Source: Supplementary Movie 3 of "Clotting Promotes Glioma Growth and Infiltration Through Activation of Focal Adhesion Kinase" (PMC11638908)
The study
The authors embed human glioblastoma cells in three-dimensional gels made of fibrin, clotted plasma or Matrigel, film them live, and ask how the surrounding matrix affects cell shape, movement and number.

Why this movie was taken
It belongs to a set following cell lines in gels. This one shows U87MG human glioblastoma cells on day 3 after embedding in fibrin; companion movies show days 1 and 2, other cell lines, and Matrigel. No drug or gene knockdown is mentioned for this movie. The fibrin gels were made from purified human fibrinogen clotted with thrombin and calcium. Imaging is phase contrast on a widefield high-content system, greyscale, with no fluorescent marker. Single panel, one field; cells lie at different depths, so some are out of focus. The methods give one image every 10 min over 3 days; no clock or scale bar is printed. The paper calls the cell extensions it scores invadopodia.

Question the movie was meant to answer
What do U87MG cells do in fibrin on the third day, in shape, extensions, position and number?

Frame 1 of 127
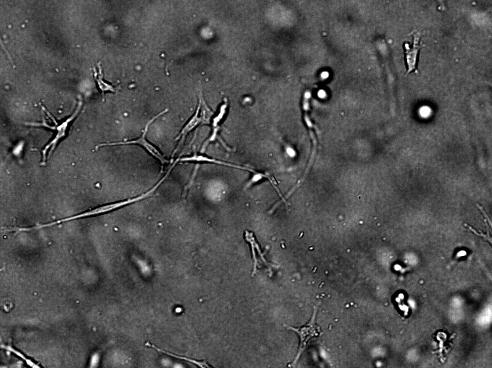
U87MG glioblastoma cells are living inside a mesh of fibrin, the polymer thrombin makes from fibrinogen, and by day 3 many have built long, branched bodies within it. In other work, cells grip fibrin through integrins such as αvβ3, extend actin-rich protrusions along or between the fibres, pull with actomyosin, and open paths with plasmin or membrane-bound metalloproteases; none of these molecules is labelled here, so contrast comes only from cell shape and thickness. The movie asks whether such cells keep extending, travel and multiply on the third day.

The cells are in mixed states. One is a drawn-out spindle, its thin body swelling mid-length, probably around the nucleus, with a process at each end. Others are forked or star-shaped, sending several arms into the gel, so they are probably testing several directions at once. A group of elongated cells meets or crosses near the centre, although overlap at different depths could mimic contact. Smaller cells with short, finger-like arms look less spread. Round, highly refractile cells have no visible extensions; they could be unattached, preparing to divide, or dying, and a single frame cannot separate these. The paper scores the extensions as invadopodia, but matrix digestion is not visible here, nor yet any movement.

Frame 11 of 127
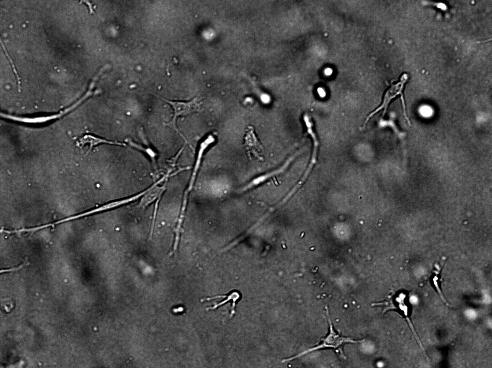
The U87MG cells are actively migrating through the fibrin, remodelling their arms as they go. Over about 100 minutes at the stated interval, several travel a body length or more while small particles in the gel stay put, so this is not drift. The star-shaped cell on the left withdraws its side arms and becomes one spindle that slides outward, trailing a long process. The three-legged cell below the centre spreads, narrows, then contracts into a compact body with new fingers. Such cycles suggest competing protrusions: one holds, actomyosin pulls the body forward, and the others retract.

The curved cell instead lengthens its leading process as its thick end follows. The central group partly separates, so its crossings were not lasting attachments. At lower right, a migrating cell reaches an immobile refractile clump; arms later emerging around the clump are probably the migrant's. One formerly compact, refractile cell nearby extends arms and moves, so it was viable, whereas other round cells stay put. No division is clear.

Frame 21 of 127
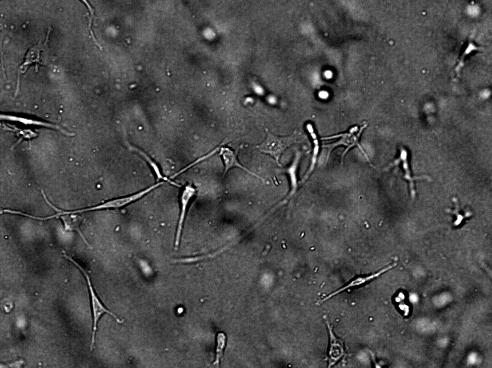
At least one U87MG cell divides within the fibrin while its neighbours keep migrating. The bright, short-tailed cell above the centre withdraws its process, becomes a sphere, pinches into two lobes and then separates into two similar compact bodies, with roughly 50 minutes between sphere and separation. Mitotic cells generally loosen adhesions and stiffen their actomyosin cortex to round up [PMC3763371], then a contractile ring splits them; that sequence fits, although chromosomes are not visible. The large round cell to the right also gives way to a blurred pair, possibly a second division at another depth.

Migration remains exploratory. The compact three-fingered cell below the centre throws a long arm to a small refractile particle, then withdraws it and leaves the other way. The club-shaped central cell shortens by about half within about 20 minutes while its body hardly travels, so this is retraction; it could be a released rear or the start of rounding. The migrant near the refractile clump departs as a spindle, leaving the clump armless, which supports the earlier reading that those arms were the migrant's.

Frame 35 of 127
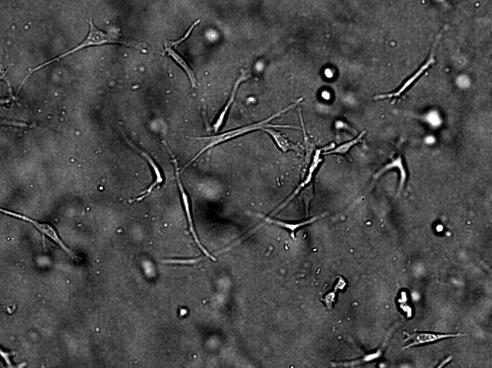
The U87MG cells now divide repeatedly within the fibrin, and the daughters resume invasion quickly. The club-shaped central cell rounds up, splits in two, and within about 70 minutes of rounding its daughters are spindles drawing apart in opposite directions. Near the lower right, a migrating spindle becomes a sphere, shows two dark parallel bars for about 20 minutes, probably the edges of a metaphase chromosome plate, and is a joined pair about 30 minutes after rounding. The pair lies along the spindle's former long axis. The star-shaped cell beside the curved cell also appears to divide: it narrows, rounds at one end and forms two compact bodies. One respreads, but the other is hard to follow.

Cells thus alternate between migration and mitosis, presumably re-engaging fibrin through integrins as cortical tension relaxes. The migrant at the refractile clump passes it and leaves. Meanwhile, the curved cell makes little progress, its long tail probably still anchored. The paired refractile spheres above have stayed round since the start, nearly six hours, making ordinary mitosis unlikely.

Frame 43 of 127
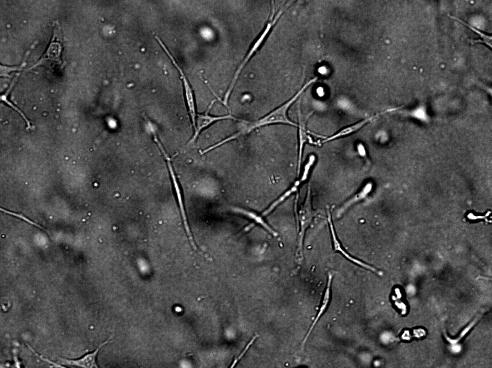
The U87MG cells are coupling division to rapid redispersal. The joined daughters near the lower right flatten, spread in opposite directions while a thin strand still seems to link them, and by 70 minutes are separate spindles. Pulling apart on fibrin probably helps break their last bridge. Below the refractile clump, another spindle becomes a sphere and, about 30 minutes later, a joined pair, so division continues.

Rear release is now clearer. The curved cell keeps its thick front almost fixed, yet loses much of its long tail within about 20 minutes, leaving it short and beaded. Sudden loss of rear adhesion under actomyosin tension would fit, although tail fibres could also have broken. Unlike the migrants around it, this cell gains no ground from the release.

A deeper three-armed cell narrows into one spindle and moves away from its former arms. A compact neighbour extends toward it, seems to touch, then retracts, so any contact was brief. The paired spheres remain round and still have not divided.

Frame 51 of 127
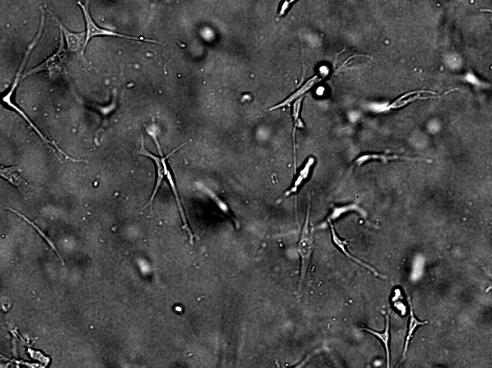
The U87MG cells' central group disperses over these 80 minutes, and one separation ends in a new association. The upper spindle pulls in its tail within about 10 minutes, travels left, then spreads three arms beside the upper-left cells. The small three-armed cell below it also crosses left and now overlies the long spindle, so that cross is two cells, possibly at different depths. These meetings look transient, as expected of single-cell migration.

Two overlapping cells lie beside the paired spheres. One drops its long left arm as it shifts past the spheres, sending out a fan of fine branches, probably exploratory actin protrusions; the other hangs below as a thin process. The spheres have stayed round for more than eight hours, further against mitosis. The curved cell withdraws the rest of its tail and is now a short, beaded bar. A compact cell to the right grows a long process, showing that compact shape can be temporary.

The joined daughters below the refractile clump spread within about 30 minutes into separate branched cells and now lie side by side, so division does not always drive sisters far apart. No new division is clear.

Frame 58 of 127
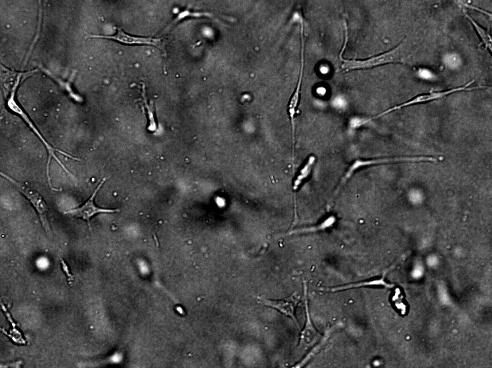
The U87MG cells spend these 70 minutes mostly retracting and re-polarising, and overlapping cells come apart. The crossed pair left of centre separates: one cell moves off and spreads four arms, while the long spindle travels the opposite way, then contracts within about 10 minutes into a short body as its trailing process disappears. That abrupt step fits a rear adhesion giving way under actomyosin tension. The thin spindle at far left also collapses toward one end.

The two cells beside the paired spheres draw apart. One passes the spheres and replaces its fine fan with fewer, longer arms, probably stabilising some protrusions and withdrawing the rest. The other stays as a bipolar spindle with very long, thin processes. The once-curved cell below them remains a compact bar.

Below centre, the deeper cell withdraws its curved arm and thickens at that end, so it may be reversing. A blurred body above the refractile clump becomes a pair, possibly a division, but no division is clear in focus.

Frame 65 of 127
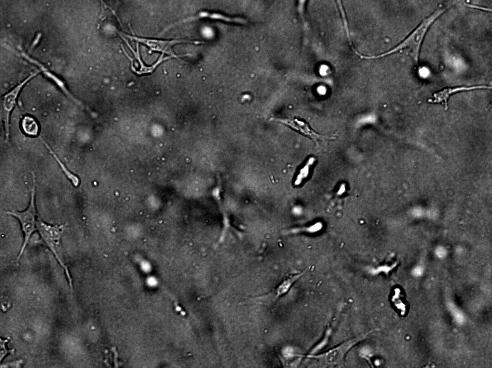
The U87MG cells divide once more and rebuild their polarity after abrupt retractions. The sphere just left of centre becomes two lobes within about 10 minutes, and by about 50 minutes its daughters are elongating and sending out fine arms, a clear division followed by renewed protrusion.

The very long bipolar spindle below the paired spheres collapses within about 20 minutes into a small spiky body, then respreads crosswise to its old axis. Its neighbour to the right also loses its long process and becomes compact. Probably actomyosin tension outlasts the anchors, after which new actin protrusions choose a fresh direction.

Elsewhere, cells converge. One climbs onto the upper-left spindle, the star-shaped cell at left reaches a neighbour, and a deeper cell at lower left travels to another, so that bright pair is a meeting, not a division. One far-left cell rounds its body while keeping a club-ended process; dark bars now visible inside it, probably condensed chromosomes, suggest it is already in mitosis. The paired spheres remain inert.

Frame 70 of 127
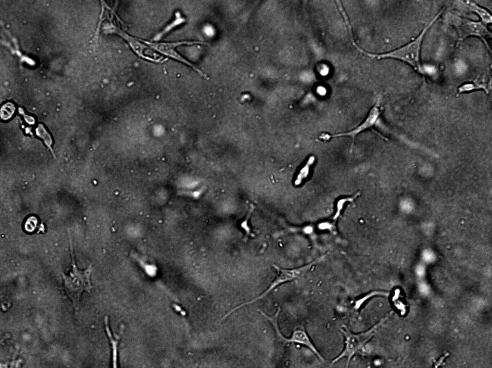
The U87MG cells enter a cluster of divisions over these 50 minutes, so the third-day population is still proliferating. The far-left cell stays rounded around its dark chromosome-like bars for about 40 minutes, then breaks within one 10-minute step into a knot of lobes. The current frame shows at least three: two smaller bodies, and a larger one that has taken up the club-ended process. More than two products would fit a multipolar spindle, which extra centrosomes can cause in cancer cells [PMC6422193], though surface blebs can mimic lobes. Its spread neighbour and the star-shaped cell each round up with similar bars, so both are probably in mitosis; the star drops its arms within about 10 minutes.

Right of centre, the club-shaped cell pulls in its tail, rounds and becomes a joined pair, probably another division, with new arms about 20 minutes later; an adjoining cell makes the lineage less certain.

Others migrate. The spiky cell reaches the refractile clump, then moves away with a long curved arm stretched back to it, as if still anchored. The recently respread cell below the paired spheres contracts and slides onto its right-hand neighbour, leaving a knobbed trailing process.

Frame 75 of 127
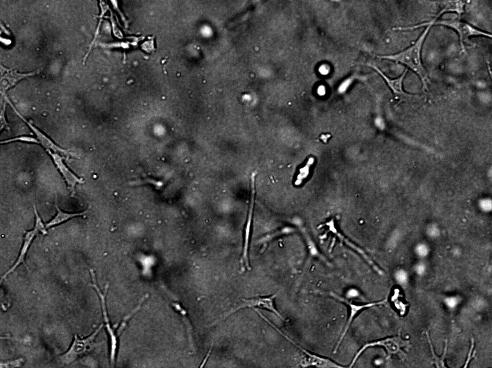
The U87MG cells finish the cluster of divisions and turn daughters back into migrants. At far left, the rounded neighbour splits within about 10 minutes, as does the star-shaped cell, confirming both as mitoses; the star's daughters share the site with a small extra body that was already beside the sphere. The cell with the club-ended process has produced three bodies, and within about 20 minutes all three stretch into spindles, so a tripolar division looks likely. In the upper-left group, a cell rounds around a dark internal figure for 10–20 minutes, then becomes two adjoining bodies, probably a further division. Such fast respreading suggests that fibrin offers ready integrin anchors once mitotic cortical tension falls.

Below the paired spheres, the migrating cell leaves its knob behind as a small isolated fragment. Its tail was probably too firmly anchored to detach and tore under tension. The long blurred process nearby belongs to a deeper cell that stays.

Other cells repolarise: a compact central cell becomes a long, thin spindle within about 30 minutes, while the cell beside the refractile clump withdraws its curved arm, then extends a fresh one back. Right of centre, the joined cells separate; one bristles with fine fingers, and a long process leaves its opposite end, although this could belong to an overlapping cell.

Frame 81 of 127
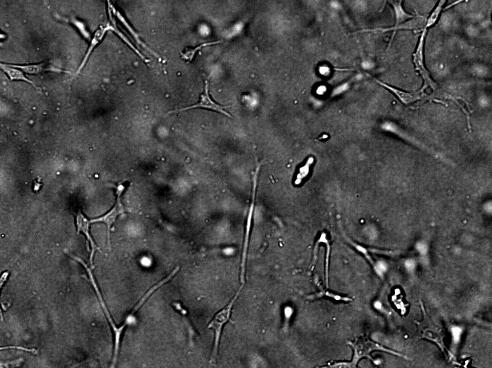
The U87MG cells spend this hour extending, contracting and changing partners, with no new division clear. The bristled cell right of centre separates from a forked spindle that had overlapped it. It keeps a few fingers and draws one into a long arm that reaches the three-armed cell by the refractile clump. That cell then drops its lower and clump-side arms within about 20 minutes and contracts into a short bar at the contact. Its own actomyosin or a pull from the neighbour could explain this.

The thin central spindle lengthens while the cell below turns and extends toward it until their tips meet, possibly along a shared fibre track. A deeper branched cell gathers into a club and travels downward several body widths.

Near the top, the two bodies left by the rounded upper-left cell flatten, leave the group together as spiky cells within about 20 minutes, then separate, so they are probably its daughters returning to migration. Overlap in that group keeps the lineage short of certain. A deeper cell at lower left rounds, possibly before mitosis. The shed fragment compacts but does not travel.

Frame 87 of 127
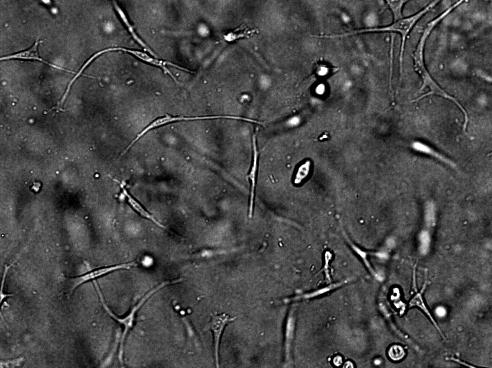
The U87MG cells divide again while their neighbours trade contacts for new axes. At the lower right, a sphere becomes a joined pair within about 10 minutes. The nearby branched cell probably supplies the second sphere, rounding in about 10 minutes. Two parallel bars lie inside that sphere, and their spacing is the same in two successive frames. Anaphase sets would be expected to move apart within minutes, so the bars are more likely the edges of a metaphase plate. Below the paired spheres, the compact bar that was once the curved cell swells at its middle into a lens with dark central marks, so it may be entering mitosis too.

The tip-to-tip contact below centre breaks within 20–30 minutes: the thin spindle climbs away, then shortens, while its partner withdraws downward. The three-armed cell above loses its upper arm and becomes a long spindle whose process now meets the climber's tip, probably because one front outcompetes the others.

The linked cells at left separate too. One moves down and spreads across the forked cell's arm; the other drops its connecting arm within about 10 minutes, then narrows into a spindle. Near the upper left, a cell glides away from its long curved tail, probably still anchored. By the clump, the short bar re-extends, whereas its two-legged neighbour collapses.

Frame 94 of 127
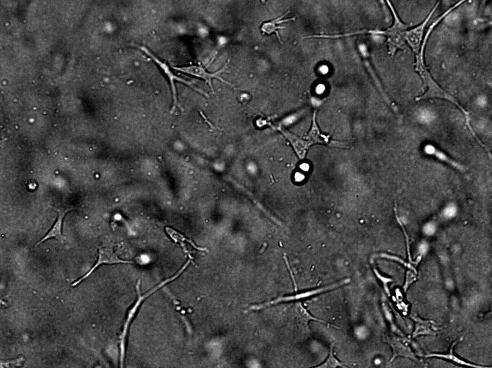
The U87MG cells complete further divisions. The sphere holding two parallel bars keeps them at the same spacing for another 10 minutes, then cleaves by 20 minutes, as expected of a cell leaving metaphase; by 40 minutes its daughters are flat and spiky. Below the inert paired spheres, the lens-shaped refractile cell, formerly the curved cell, also carries dark central bars, furrows and pinches into two lobes over 20–40 minutes. It thus follows the same mitotic course, and it parts along its long axis. Its lobes stay compact, so respreading differs greatly between divisions, perhaps because this cell had already lost its hold on the fibrin.

Neighbours keep migrating. The climber shortens from its lower end into a compact body at the contact, while the long thin spindle pulls in its tail and heads toward the spheres. A branched cell now reaches the new pair, but another emerges from behind the spheres, so its identity is uncertain.

At upper left, the curved tail disappears within 20–40 minutes, consistent with anchor release; its owner overlaps a neighbour, then both spread arms apart. The fingered cell beside the bar crosses it within about 40 minutes, probably at another depth, trailing a thin process. Near the clump, a three-armed cell drops its upper arm in about 10 minutes, leaving a hairpin between clump and neighbour, probably held at both anchors.

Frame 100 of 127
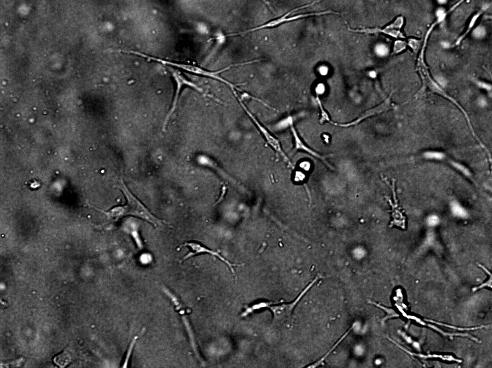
Two adjacent U87MG cells at upper right divide almost together, while their neighbours keep migrating. Their separate bodies, pressed side by side, round within about 10 minutes into one lobed cluster that still holds a long arm. At least two lobes contain bars resembling chromosome plates. One half cleaves first and the other about 10 minutes later, giving four bodies, which in the current frame are angular and starting to respread. Two ordinary divisions explain this better than one multipolar mitosis; their synchrony could mean the cells are recent sisters, although I cannot trace that lineage.

The refractile pair below the inert spheres has not spread about 90 minutes after forming, unlike most daughters here.

The clump's hairpin opens within about 10 minutes: one cell straightens through the clump while its partner leaves as a spiky body. The forked cell at lower left abruptly withdraws its contacting arm, again suggesting anchor release. Below the inert spheres the merged branched shape resolves into separate cells: one throws a long process toward the large branched cell at right within 20 minutes, another lengthens to meet the upper-left group.

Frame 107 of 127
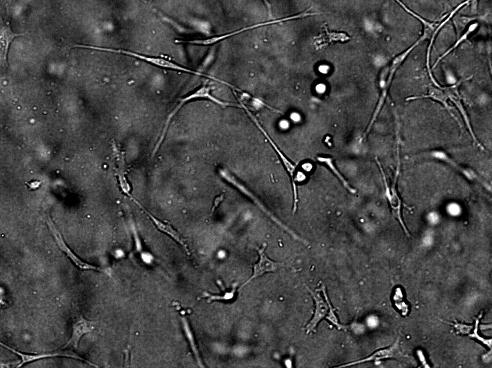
A U87MG cell beside the central spindles divides while its neighbours detach and take new routes, so proliferation and migration continue together. This deeper, bar-shaped cell gathers into a bright oval over about 60 minutes, then forms two spheres within 10, as expected of cytokinesis. A deep cell at right also rounds, possibly before mitosis.

The three-armed cell beside the dividing cell draws out into a long spindle, then loses its upper process within about 10 minutes and slides past the refractile pair as a short bar. Sudden rear release under actomyosin tension fits. The cell that had reached out from the inert spheres likewise leaves them and gathers against the large branched cell to its right. The fingered cell fans out, then keeps a few long arms, suggesting that some protrusions anchor while others retract.

Of the four bodies from the paired divisions, at least one separates as a spiky cell; overlap with the large branched cells hides the rest. The refractile pair still has not spread after more than two and a half hours. Its earlier bars and furrow support a real division, so the failure probably lies afterwards, as arrest, death or lost adhesion.

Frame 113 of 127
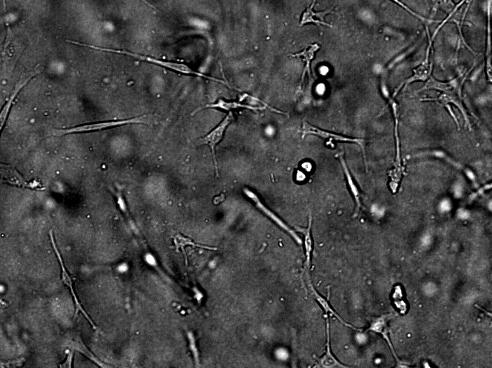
The U87MG cells complete another division as several migrants reverse or change axis. The deep rounded cell at right elongates within 10 minutes and forms two lobes by 20, then separates into two spheres, confirming the mitosis suspected earlier. The two spheres formed beside the central spindles also move apart, but neither has visibly respread; they may be leaving the focal plane.

Retraction is abrupt. The spindle touching the refractile pair gathers its lower process and withdraws upward within about 20 minutes, then spreads beside the forked cell. The two-legged cell at right first extends downward, then loses that process within 10 minutes and becomes a spiky body. Probably adhesions release under actomyosin tension, leaving other anchors to set direction.

New protrusions follow: the short bar becomes a spindle, and the fingered cell at left leaves its neighbour and straightens. The star-shaped cell climbs to the deeper bar's tip, joining an apparent chain, perhaps guided by shared fibrin tracks, though overlap could mimic contact.

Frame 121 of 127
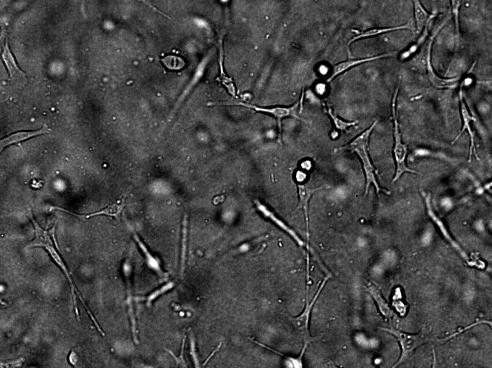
One U87MG cell goes from invading spindle to mitosis in these 80 minutes, showing how directly migration gives way to division. The long spindle at upper left draws in both processes and is lens-shaped about 10 minutes before the current frame. It is now an oval containing two parallel bars, like those that kept a constant spacing in earlier mitoses, so probably the edges of a metaphase plate. They lie across the cell's former long axis, so the daughters should part along it; in other cells, interphase adhesions and retraction fibres orient the mitotic spindle this way [PMC4910015].

Others keep migrating. The fingered cell at right leaves its branched neighbour, appears to cross the club-ended cell and spreads several body widths away within about 40 minutes. That club then sheds its upper attachment and fans out below, as if released at the rear. The spindle below the small particles contracts onto them within 10–20 minutes; they then shift with the spiky body there, suggesting adhesion or traction.

The refractile pair below remains unspread about five hours after forming, making arrest or death likelier.

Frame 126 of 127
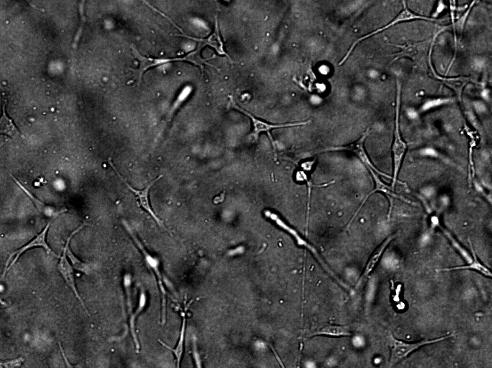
The U87MG daughters of the upper-left mitotic cell return to invasion within these 50 minutes. The bars keep their spacing for a further 10 minutes, then the cell cleaves by 20 minutes, and the daughters lie along the mother's former long axis, as predicted. They flatten, and now spread branched arms beneath a neighbour. Falling cortical tension and renewed integrin anchoring would explain this, although neither is labelled.

Elsewhere, protrusions remain disposable. The cell beside the inert spheres stretches into a long spindle, then loses it within the last 10 minutes, leaving a spiky remnant against them, probably through anchor release under actomyosin tension. The large branched cell replaces its lower fingers with fewer, longer arms and drops an upper arm. A deep cell moves to the bar-shaped cell at right and gathers into a bright knot there; overlap remains possible.

The forked shape at far left resolves into two cells without rounding, so it was probably two overlapping cells. The unspread refractile pair becomes more irregular while its neighbour leaves, further favouring death. To the end, then, cells both migrate and divide in fibrin.

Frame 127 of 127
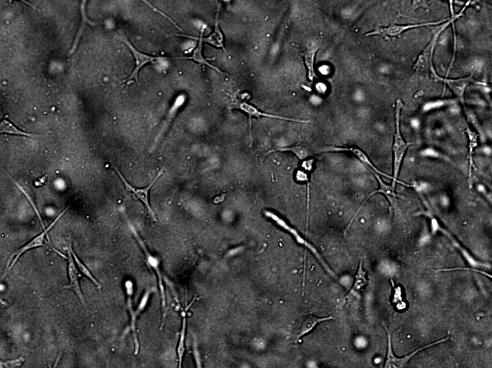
The U87MG cells end the movie still remodelling in fibrin, with several losing one protrusion while another holds or grows within this single 10-minute step; none visibly divides. The large branched cell at upper right drops its long lower arm and becomes a spindle on a new axis. The spindle near the unspread clump contracts into a spiky body. Both fit anchors failing under actomyosin tension, though force is not measured.

Protrusion restarts just as fast. The spiky remnant beside the inert spheres sends out a fresh arm, so it was a viable cell after collapse. Beside the refractile pair, a process spreads leftward as the long thread below shortens and its side branch disappears, probably one cell passing the pair and withdrawing its rear. The upper forked cell loses its side arm, streamlines and reaches the deeper bar-shaped cell, or overlaps it. The upper-left daughters' group also opens into separate branched bodies, so division has fed new migrants.

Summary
U87MG cells in fibrin alternate between exploratory migration and division throughout this roughly 21-hour record (times from the stated 10-minute interval). A cell extends several arms, keeps some, withdraws others and moves its body along the survivor. Tails often vanish within 10–20 minutes, probably when adhesions fail under actomyosin tension. Cells had moved a body length or more by 1 h 40 min, and the central group dispersed by about 8 h. At least fifteen divisions can be made out, near 3, 4, 5.5, 7 and 9.5 h, in clusters at 11–12 h and 14–16.5 h, and again near 18 and 20 h. Dividing cells withdrew most processes and rounded; several held parallel dark bars, probably a metaphase plate, at constant spacing for 10–20 minutes before cleaving. Many daughters respread within about an hour, probably re-engaging fibrin through integrins. Contacts were mostly brief or ambiguous because of depth. Two spheres and one refractile clump stayed inert throughout. Matrix digestion, integrins and force were not visible.

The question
The movie answers partly. Shape is clear: cells switch between spindle, branched, spiky and round forms (frames 1, 51, 107, 127). Extensions are long, branched and quickly remodelled (frames 43–58, 126–127), but without actin, protease or matrix labels they cannot be confirmed as invadopodia. Position changes clearly: cells travel while gel particles stay put (frames 1–11, 51–58). Number is only partly answered. Repeated divisions (frames 21, 25, 34, 42, 59, 69–74, 87–91, 98–99, 107–110, 123) show proliferation, and the share of the field covered by sharp cell texture rises from about 13% to 22%, mostly in the right half. That rise could also include arrival, spreading or focus, and cells cross the field edges and focal depths, so net growth is unmeasured. One field in fibrin cannot show that fibrin causes these behaviours.

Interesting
One rounded far-left cell broke into three bodies that all became spindles (frames 65–75). This could be tripolar mitosis from extra centrosomes, with moderate confidence; an overlapping cell is the main alternative. A four-lobed cluster at upper right (frames 96–100) is better read as two adjacent cells dividing about 10 minutes apart. Labelled histone and centrin in three-dimensional time-lapse would test both.

Migration geometry may guide division. Three elongated cells parted along their former long axes (frames 29–35, 86–91, 120–123). The observations are fairly secure, the rule is not. Measuring many mitoses with labelled chromosomes and actin, with and without integrin blockade, would test it.

The curved cell of the opening frames lost its tail (frames 41–44), stayed a compact bar for about seven hours, then showed bars, a furrow and two lobes (frames 86–91) that never spread and became irregular by frame 126. The cell seems able to divide but not to re-grip the matrix. Arrest, death or lost adhesion could explain the outcome; death is favoured only weakly. Caspase and membrane-integrity dyes, with a cell-cycle reporter and adhesion marker, would distinguish these.

